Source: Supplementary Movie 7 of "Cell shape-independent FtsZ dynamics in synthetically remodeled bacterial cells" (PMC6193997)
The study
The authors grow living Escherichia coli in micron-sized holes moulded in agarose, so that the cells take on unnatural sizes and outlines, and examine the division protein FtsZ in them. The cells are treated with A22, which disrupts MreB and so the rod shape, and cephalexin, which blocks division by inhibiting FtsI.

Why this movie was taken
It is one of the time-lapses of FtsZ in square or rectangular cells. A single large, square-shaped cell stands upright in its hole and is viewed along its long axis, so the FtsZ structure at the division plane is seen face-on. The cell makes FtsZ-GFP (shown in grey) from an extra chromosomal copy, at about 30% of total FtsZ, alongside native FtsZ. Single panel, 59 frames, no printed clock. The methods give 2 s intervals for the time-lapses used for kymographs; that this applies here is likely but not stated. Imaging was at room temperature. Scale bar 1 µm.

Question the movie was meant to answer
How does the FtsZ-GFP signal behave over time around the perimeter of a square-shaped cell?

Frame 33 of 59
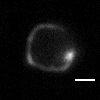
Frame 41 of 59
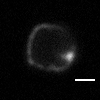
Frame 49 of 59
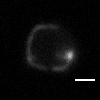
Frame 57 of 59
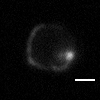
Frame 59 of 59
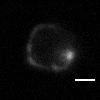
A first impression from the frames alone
An inward FtsZ projection grows from the anchored cluster, appears to swing about it, then becomes a separate inner lobe. Seen: the cluster is compact at frame 39. By frames 40-42 it has a tapered point reaching into the cell. In frames 44-45 the point is longer and tilts toward the cluster's nearest corner, and in frames 47-50 it shortens. In frames 52-55 a broad inner lobe appears, with a faint second maximum inside the core at frame 55. The core stays in place. Earlier, the cluster alternates between elongated along the membrane (frames 1, 19-20) and round (frames 12-14). Inference: a bundle fixed at one end may peel off the membrane and pivot or splay into the cytoplasm. This would fit a cluster that is immobile in position but remodels, and the notes do not describe any swing. Alternatives are a ring segment running along the cell's long axis and projecting inward through tilt or blur, or an aggregate rocking.

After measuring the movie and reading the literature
Fixed division-protein clump grows an inward arm
In one square-moulded bacterium, a bright clump of the division protein FtsZ stays almost still at the cell edge while faint signal on its inner side lengthens and fades over tens of seconds, though one blurred plane cannot show whether that signal truly leaves the membrane.

What cannot be settled comes first. Whether this FtsZ signal leaves the membrane needs a fast z-stack with a membrane marker, and whether core and arm exchange protein needs separate bleaching. Neither exists here, so cause and mechanism are untested. Everything below concerns one clump in one cell.

FtsZ normally lines the membrane at the division site. In this square-moulded E. coli, a very bright clump sits on the right-hand wall. Between frames 39 and 45 its inner contour moves from 8 to 13 pixels from the clump (about 400 to 650 nm), then drops to 9 by frame 47. Inner signal rises 12.5 grey levels there, against under 3 at the left wall and top; weaker controls at the bottom and corner change by up to 4.7. The core stays within about a pixel. A broader lobe follows at 52-57 with a faint maximum of its own, but it overlaps a brightness and noise step at frame 52. That it is the earlier arm, detached, is not shown.

Inner signal relative to the core rises five times in the movie. Three are clear raw rises pointing inward: about frames 8-9, 40-46 and 53-57. The rise at 21-22 is partly the core dimming, and that at 28-32 points along the wall. The first falls while the core is saturated, so only 40-46 has no caveat.

The swing is about 12-15 degrees, above resampled pixel noise. Part of it, about 4 degrees, could come from the core's own shift, and frames appear averaged in pairs, so the errors are optimistic. A pivoting rod is not shown.

Timing: the paper's kymograph of this cell covers 354 s, implying 6 s per frame, so the first extension took about 36 s.

Changing inward features on the wall appear in 2 of 4 other time-lapses opened: a knob in Movie 6, perhaps partly unmasked as the wall spot fades, and a hook in one of six Movie 2 cells. Movie 5 shows none. Movie 10 shows internal clumps, and the static Movie 4 an inward row of spots.

My best guess is bundles extending from a near-stationary clump; a sloping wall seen in projection is almost as likely. The paper, the only one I opened, reports the immobile spot, and internal spots and chains elsewhere; its perimeter kymograph cannot show inward arms. What is left as new is an inward extension and retreat from such a spot, in one cell.

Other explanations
1. Membrane-bound FtsZ at another depth, projected through blur on a sloping or folded side wall (about 35%). For: the upper right of this ring is dim and fuzzy throughout, and treadmilling there would give changing lobes. Against: 650 nm reach and a faint second maximum need a marked slope; the paper says cells were scanned in z (said of hearts). Not tested.
2. Aggregate changing shape or rocking (about 12%). For: the paper calls such spots abnormally bright and immobile; the core shifts about 0.7 px during the swing. Against: the lobe comes and goes with little core motion.
3. Focus, illumination or display artefact (about 8% for 40-46; a probable contributor to 52-57). For: noise and whole-cell brightness step at frame 52. Against for 40-46: left wall and top flat, wall width steady, noise steady.

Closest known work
Opened: only the source, PMC6193997. Same: immobile spot in this very cell, internal FtsZ spots and chains in other cells. Left as new: signal that extends inward from an immobile spot and recedes while the spot stays put, in one cell.
Abstracts only, not opened: PMC6016244 and PMC5979038 (FtsZ vortices or rings on flat membranes in vitro, not an inward arm in a cell); PMC4383033 (cryotomography, single-layered Z-ring parallel to the membrane); PMC7858058 (B. subtilis protofilaments migrating from the ring over the chromosome). The source's ref. 12 (cytoplasmic clusters in normal cells) was not opened.

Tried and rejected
Whole-field defocus for frames 40-46: not supported, wall width and left-wall and top controls steady. Repeated frames: none. Pivot: not established; part of the angle change may be core shift or redistribution of brightness. Five equal bouts: narrowed to three clear raw inward rises, one without caveats. '4 of 5 movies repeat': narrowed to 2 of 4 time-lapses. Bottom-wall and SW-corner controls are weak because their boxes take in part of the ring, and they changed by up to 4.7 levels. Nine searches found no dynamic inward arm from an FtsZ clump, but they cover titles and abstracts only.

